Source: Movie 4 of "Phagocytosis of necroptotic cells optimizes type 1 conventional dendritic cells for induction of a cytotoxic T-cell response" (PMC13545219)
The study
The authors engineered mouse TC-1 lung carcinoma cells so that adding cumate switches on either BimS (designed to trigger apoptosis) or a self-oligomerizing RIPK3 (designed to trigger necroptosis). They then compare how dendritic cells respond to the two kinds of dying cell.

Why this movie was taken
It is part of the validation of the inducible RIPK3 line (TC-1-iRIPK3). The cells were treated with GW806742x, an inhibitor of MLKL, the pore-forming protein downstream of RIPK3 (2 µM in the methods). Cumate is presumably also present, although the movie's caption does not say so. Single panel: greyscale transmitted-light Incucyte images with Cytotox Red Dye overlaid in red; the dye enters cells whose plasma membrane has become permeable. The printed clock runs from 0 h to 21 h, with 23 frames, so roughly one per hour. Scale bar 400 µm; field 1.75 x 1.29 mm.

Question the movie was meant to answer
With the MLKL inhibitor present, what happens over time to the shape, number and dye uptake of the TC-1-iRIPK3 cells?

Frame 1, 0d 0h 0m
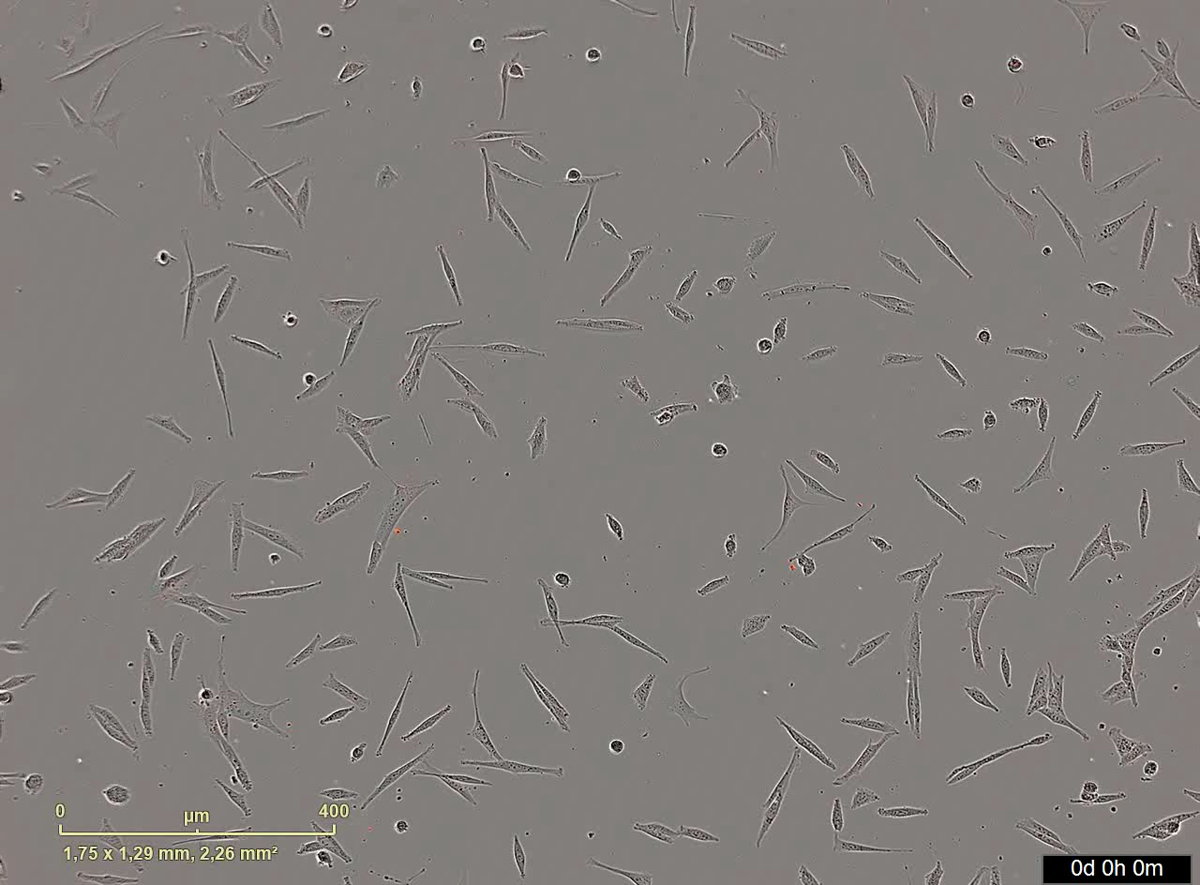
TC-1 carcinoma cells grow attached to the dish, pulling themselves into spindles through adhesions and the actin cytoskeleton, and they normally keep dividing while there is free space. This line carries a cumate-switched RIPK3 that self-oligomerizes, so once made it should activate without an upstream death-receptor signal. In other work, clustered RIPK3 phosphorylates MLKL, which then oligomerizes and permeabilizes the plasma membrane; water and ions rush in, the cell swells and its contents leak. Cytotox Red reports that last step, because it reaches nucleic acids only when the membrane fails.

GW806742x was found as a binder of mouse MLKL, but it does not stop RIPK3 phosphorylating MLKL and may act partly through RIPK1 (PMC12463104). The experiment asks whether RIPK3 can still kill in its presence. If MLKL is the only route and the block is complete, cells should stay spread, exclude dye and multiply. RIPK3 can also activate caspase-8, so shrinkage and blebbing would point to apoptosis instead.

At the start the population looks healthy and sparse: most cells are elongated and firmly spread, with ample room to expand. A minority are round and refractile, either in mitosis or poorly attached; one image cannot separate these. Strong signal is confined to a few specks smaller than a cell, probably debris. A faint, granular signal lies in a few large flat cells and over two rounded ones, perhaps autofluorescence or internalized dye. Almost every membrane is therefore intact.

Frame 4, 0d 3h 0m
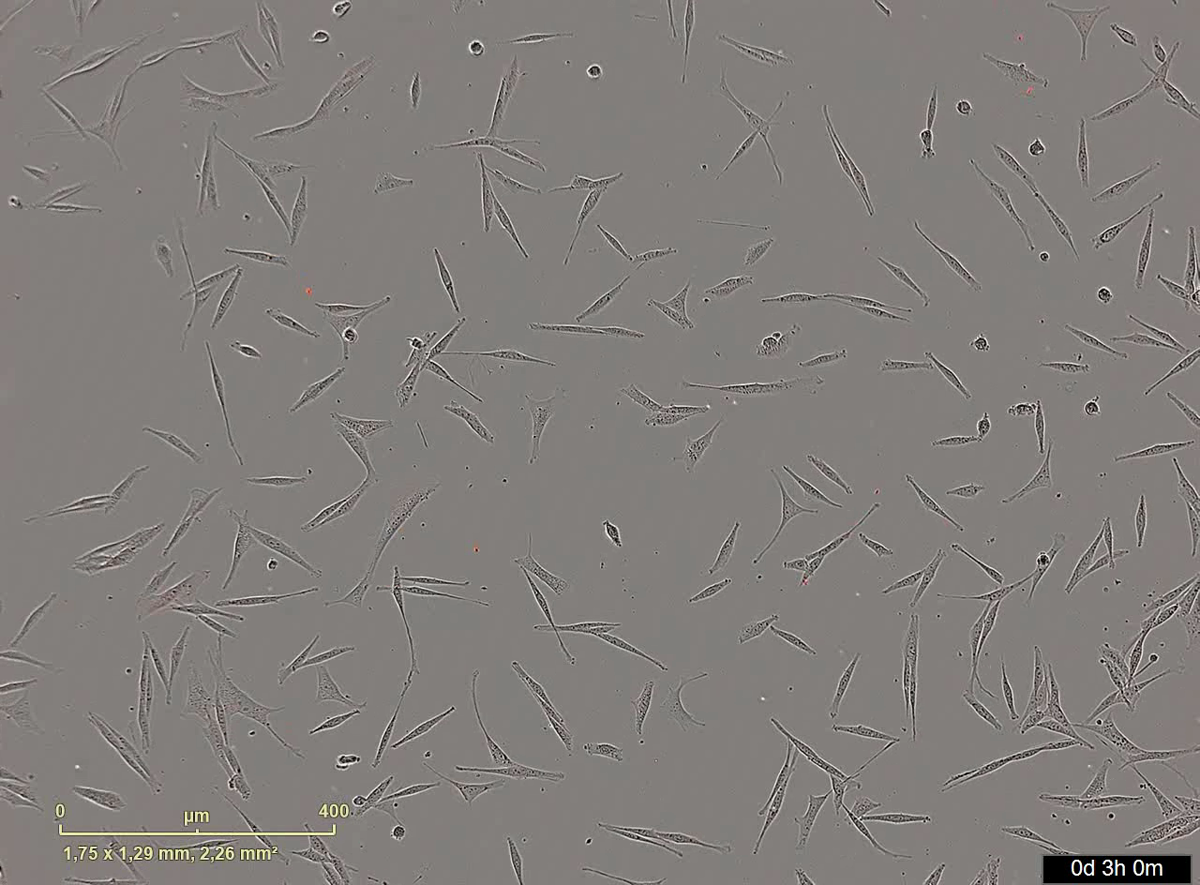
The TC-1 cells are still consolidating their grip on the dish, with no sign yet that RIPK3 is harming them. Several round, refractile cells flatten within one to three hours, and each becomes a single spindle or a many-pointed cell. That favours incomplete attachment over mitosis for these cells, since a division should leave two daughters. Already attached cells lengthen and extend processes, some reaching neighbours, probably as actin-driven protrusions form new adhesions and contractility pulls the body into line. A few cells are still round or newly so; mitosis could explain some, but I cannot follow a clear division here.

The spread cells continue to exclude Cytotox Red. The two rounded cells with faint signal also flatten by 2 h, so that signal did not mark death. The brightest specks stay smaller than a cell and shift position from hour to hour, as loose debris would. This cannot yet be credited to MLKL inhibition: in the paper's companion movie of the same line without the inhibitor, stained cells are just as rare at 3 h. If cumate was added near time zero, RIPK3 probably still has to be transcribed, translated and clustered.

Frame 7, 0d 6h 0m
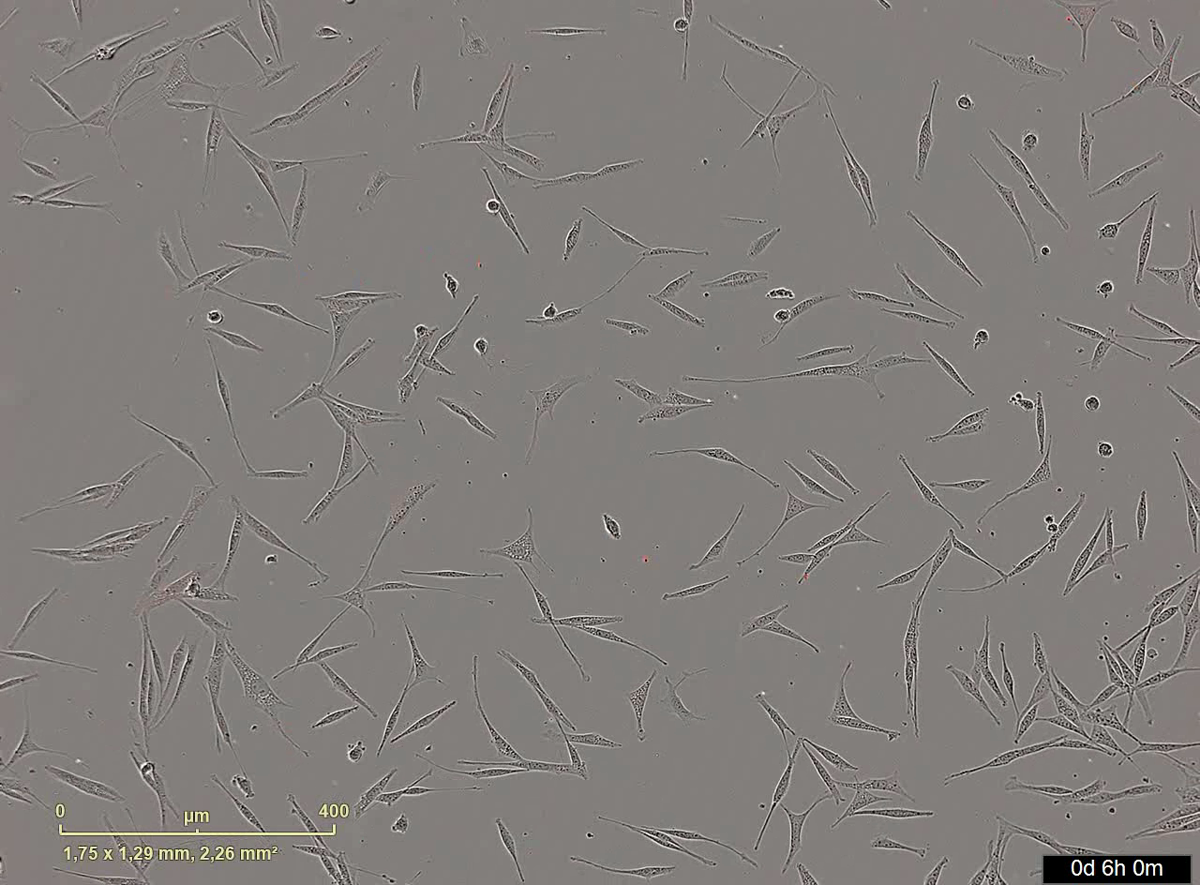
The TC-1 cells still behave as live, motile cells, and most show no sign of RIPK3-driven injury. Spindles lengthen, send out branched processes and meet end to end, while one cell shortens into a compact body and spreads again within about two hours. Such cycles of retraction and re-extension need working adhesions, actomyosin and energy, so these cells are more than merely unstained. Their number has not clearly risen.

A few cells take a different course: near the right side, one already rounded cell puts out lobes and becomes a cluster of small bodies, and another becomes two small bodies on top of a spread neighbour. Neither takes up Cytotox Red. Apoptotic blebbing is possible, but living cells also bleb when poorly attached, and the second could be a division.

Dye remains in specks. One stays at the tip of a spread cell, so not all are loose debris, and the faint granular signal in large flat cells persists without any change in their shape. In the companion movie without inhibitor, stained patches of cell-like size have already risen from about 3 at 3 h to nearly 30 at 6 h, alongside rounding cells. Here they stay at 8 or 9. Protection therefore begins to show, provided cumate was added in the same way.

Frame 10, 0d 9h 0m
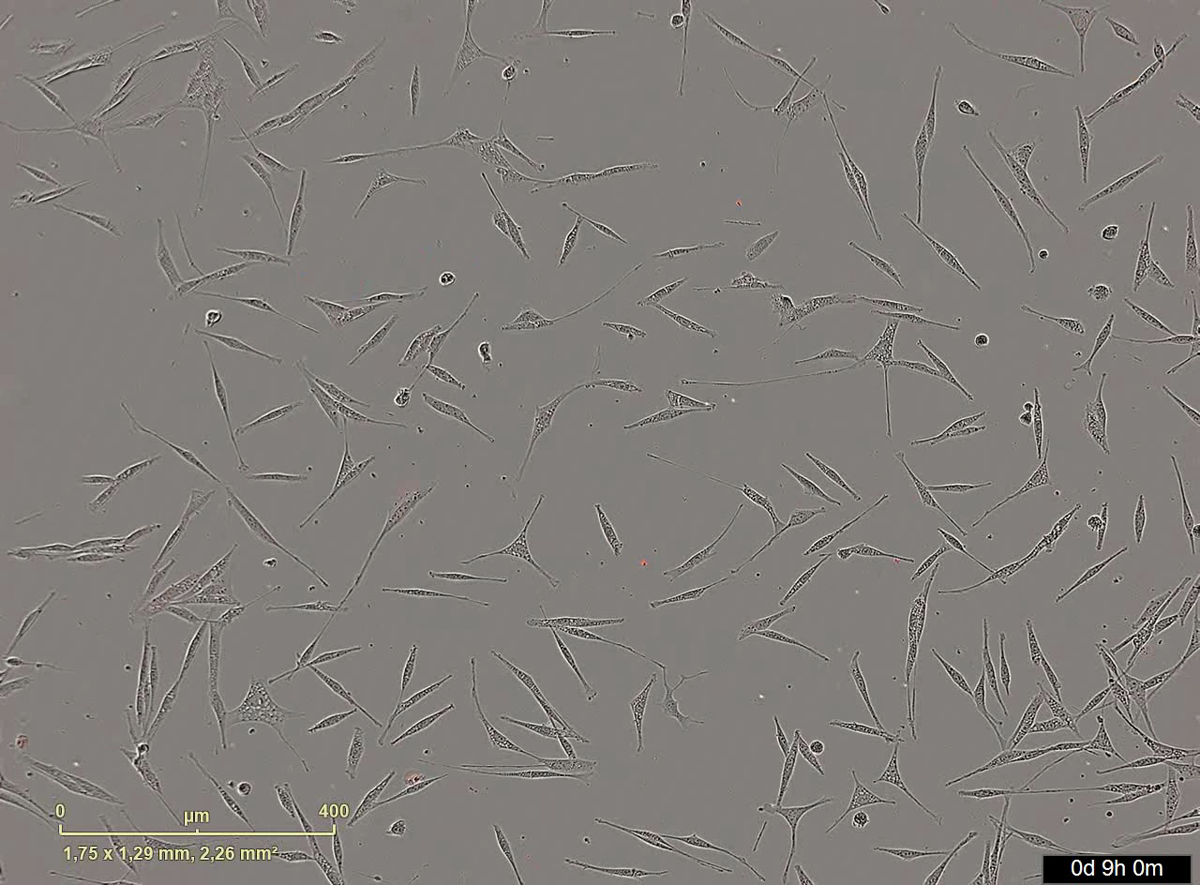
The first TC-1 cells now lose their membrane barrier, while the rest keep attaching and spreading. At the left edge, a three-pointed cell still spread at 7 h has contracted by 8 h and is a small, Cytotox Red-positive body at 9 h. At the lower centre, one of two overlapping cells becomes a granular, ballooned, unstained body on its neighbour at 8 h and stains within the next hour. Both therefore die in place, changing shape about an hour before they leak. That order fits apoptosis followed by secondary rupture, but caspase activity is not measured and background death is possible.

Other rounded cells recover. Two on the right flatten into compact spindles within an hour, then lengthen until they meet. The paired bodies on a spread neighbour form one round body by 7 h, which flattens against that neighbour, or is taken up by it, by 8 h. The lobed cell alternates between round, elongated and two-lobed shapes without dye, so its blebbing is dynamic. Elsewhere, a spread cell rounds up within about an hour and stays round.

There is no wave of lysis. Without the inhibitor, in the companion movie, about 60 stained patches are present by 9 h, against about 8 here. That fits MLKL blockade.

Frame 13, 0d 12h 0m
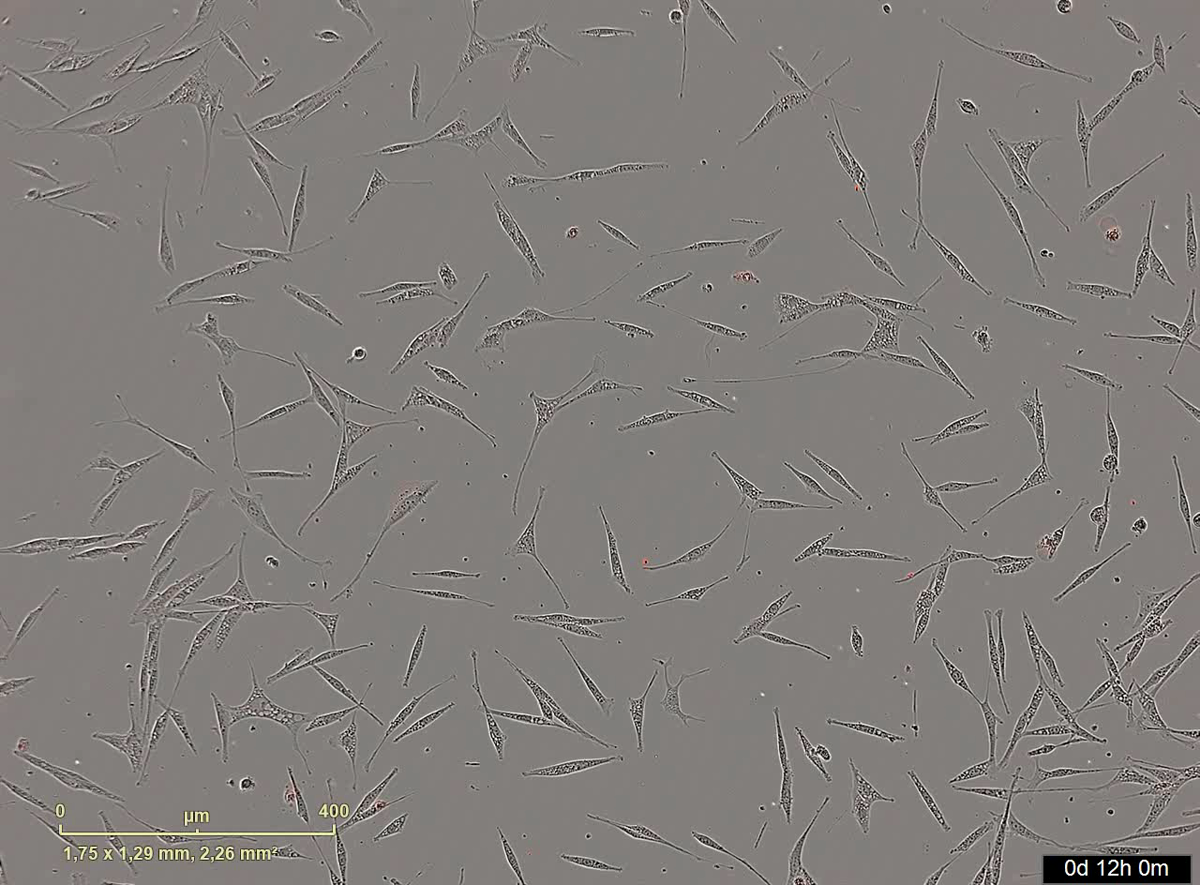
A few more TC-1 cells die and lose membrane integrity, while the great majority stay spread, motile and unstained. One short spindle in the upper middle becomes a small, round, Cytotox Red-positive body between 10 and 11 h. On the right, an elongated cell shortens and puts out pale balloons at 10 h, shows traces of dye at 11 h and stains clearly at 12 h. Near the upper right, a cell that had rounded by 10 h gains a balloon and faint dye at 11 h and strong dye at 12 h. Rounding and ballooning thus come before full leakage. Similar dye-filled balloons are common in the paper's iBimS movies, where apoptosis was induced, whereas the uninhibited RIPK3 cells mostly become compact stained bodies. The shape therefore leans toward apoptosis with secondary rupture, perhaps through RIPK3–caspase-8, although residual MLKL activity and background death remain possible.

These losses stay scattered. On the left, a refractile round cell extends a process and flattens into a many-pointed cell, so rounding is not always terminal. Surviving cells become more granular, and some fill with rounded, vacuole-like bodies. Cell number shows no obvious rise. At 12 h about 110 stained patches are present without the inhibitor, against 13 here, which is strong evidence of protection.

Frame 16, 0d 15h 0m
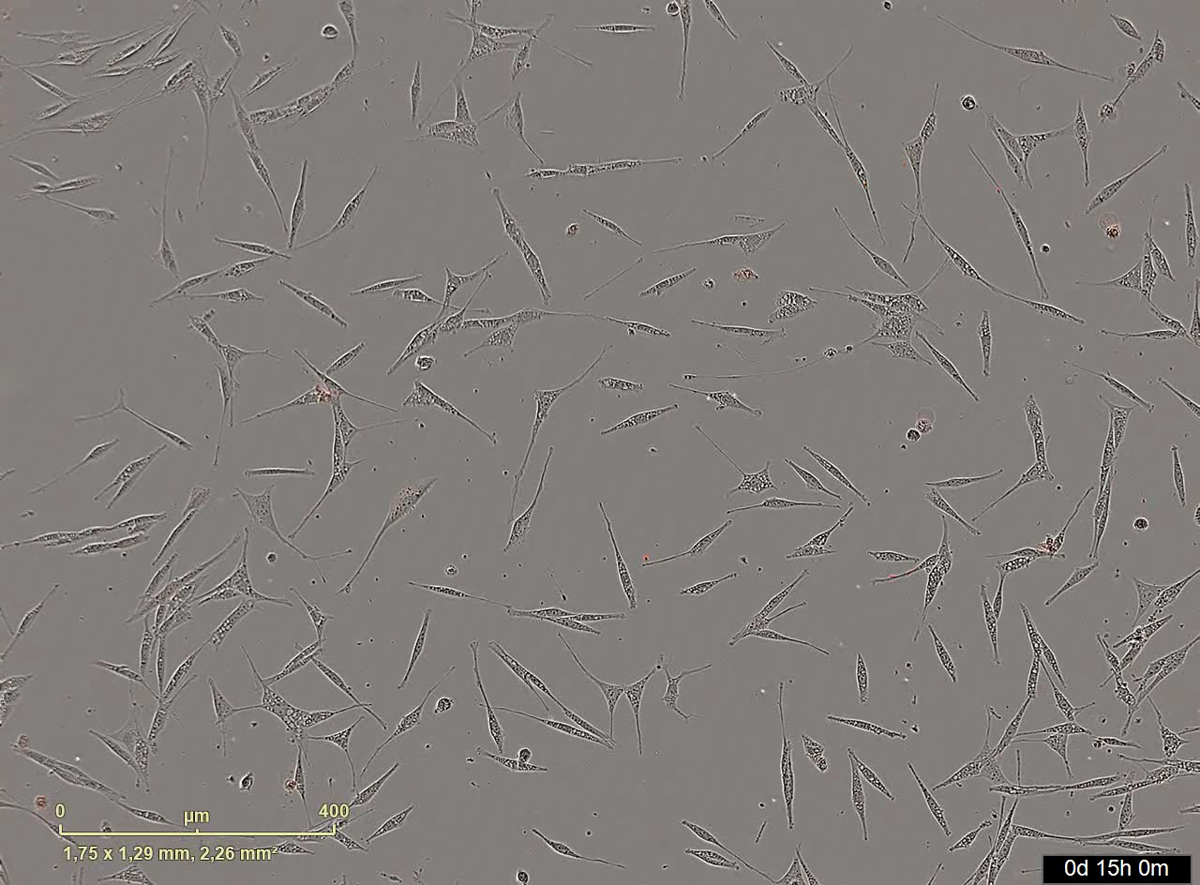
TC-1 cells continue to die one or two at a time, while most keep intact membranes and remodel their adhesions. On the right, two adjacent spindles are still spread at 13 h; by 14 h one has rounded, and by 15 h both are compact bodies, one with faint Cytotox Red and a pale balloon-like envelope. Contraction, then swelling and leakage, within two hours suggests apoptosis with secondary rupture, though residual MLKL pores are not excluded. Nearby, a small spindle lying along a neighbour's long process collapses between 14 and 15 h into one round body and a few small beads without clear dye, probably apoptotic fragmentation.

On the left, one of several touching spindles collapses between 12 and 13 h into a stained, ballooned body, which brightens through 15 h while it stays stuck where its spread neighbours meet. The neighbours keep their shape, so the dye marks the dead cell's remains, held on their surface or perhaps partly engulfed, rather than leakage from living cells.

Other compact cells recover: two round ones on the right flatten and lengthen by 13 h, and an irregular one spreads into a spindle. Cell number has not clearly risen, so viability seems better preserved than growth.

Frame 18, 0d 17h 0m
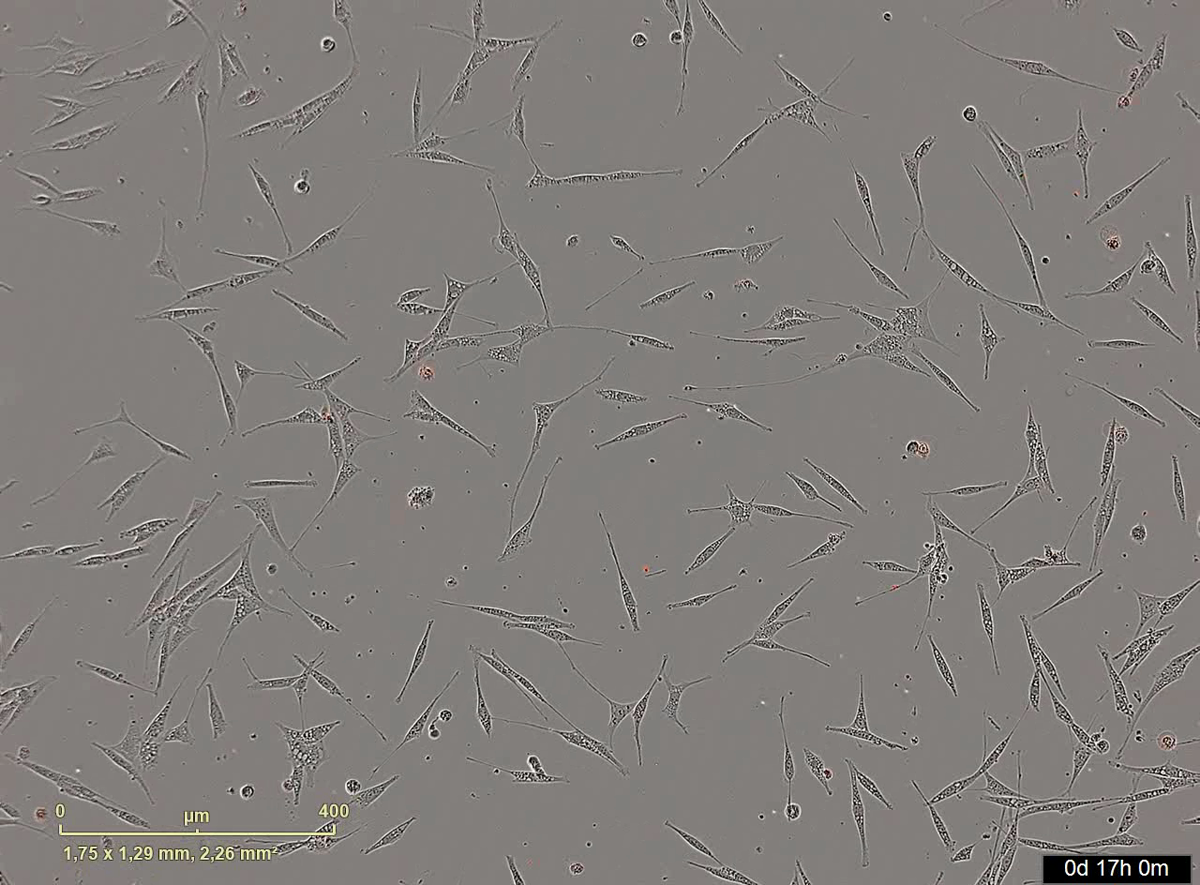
TC-1 cells still die one at a time, and several follow the same order: detach and round first, lose the membrane barrier afterwards. In the right half, one cell of an elongated pair has a rounded body at its end by 16 h; at 17 h that body carries Cytotox Red and a pale balloon. Near the lower right edge, a cell is a smooth, unstained sphere at 16 h and stains within the next hour. Left of centre, a cell that had stayed round for hours begins to stain at 16 h and is strongly stained at 17 h. Leakage thus follows rounding after an interval that varies from about an hour to several. That fits secondary rupture after apoptosis, although residual MLKL activity could also rupture a rounded cell.

Left of centre, a large flat cell still spread at 16 h is replaced at 17 h by a compact cluster of blebs with no more dye than before. This is the most apoptosis-like shape so far, perhaps reflecting RIPK3–caspase-8 signalling, though caspase activity is not measured.

Most cells remain spread, and some make new contacts. The round body left by the collapsed spindle stays on its neighbour's long process and does not re-spread, as expected of a dead cell.

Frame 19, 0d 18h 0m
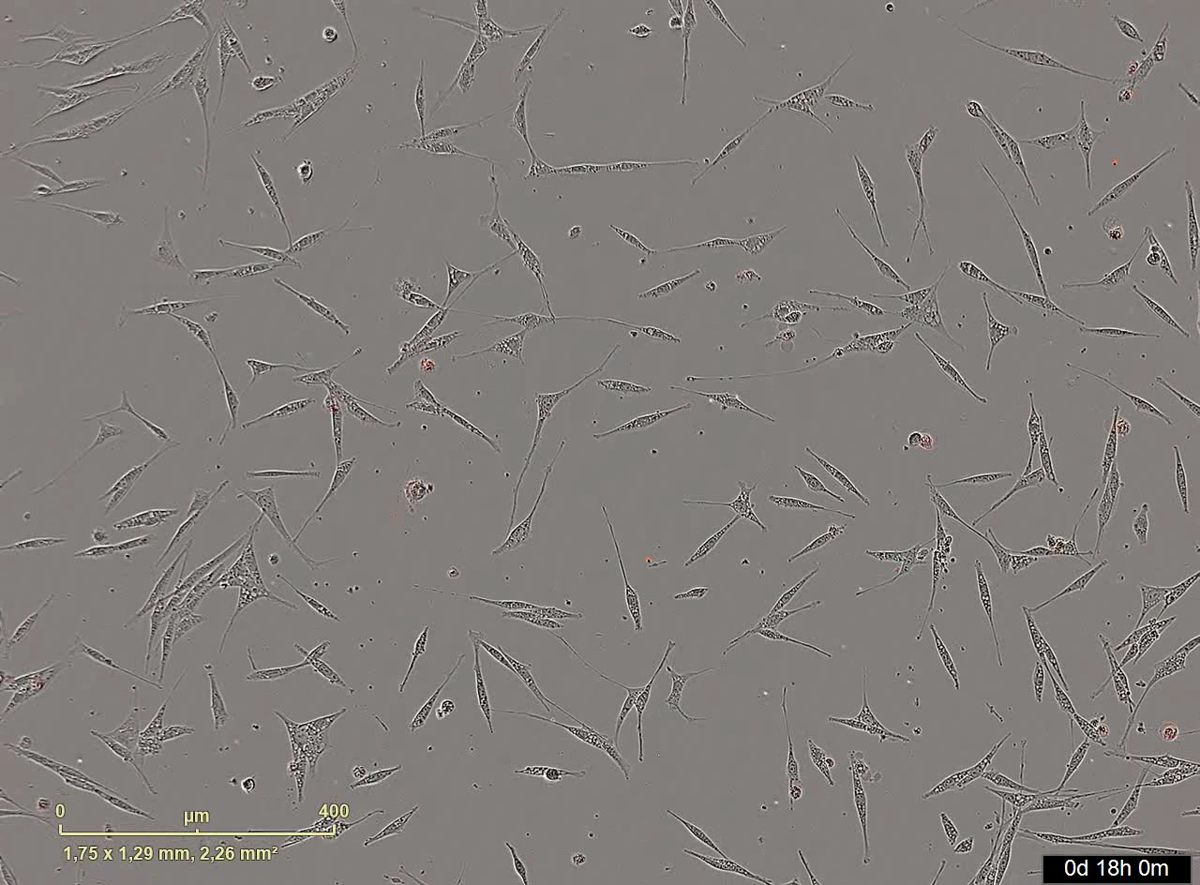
TC-1 cells that contracted earlier are now losing their membrane barrier. The bleb cluster left of centre takes up Cytotox Red within this hour, and so does a compact body resting on a spindle near the lower right. Blebbing before leakage is the order expected of apoptosis followed by secondary membrane failure, and it strengthens that reading for the first cell. RIPK3–caspase-8 signalling could drive it, but caspase activity is not measured. At the left edge, stained material appears among overlapping spindles that keep their shape, probably a dying member of the group.

Other deaths look faster. Right of centre, a spindle still spread at 17 h is gone, and a small body with a pale balloon but hardly any dye lies near its place. The membrane has swollen out while still excluding most dye. Contraction and swelling both fall between frames, so residual MLKL pores remain possible.

Rounding is still reversible for some cells: one unstained round cell near the right edge flattens into a short spindle, and another near the top attaches to a neighbour and begins to lengthen, so both were viable. Most cells stay spread and exclude dye, and their number has not clearly risen. Death is therefore accumulating gradually rather than sweeping the population.

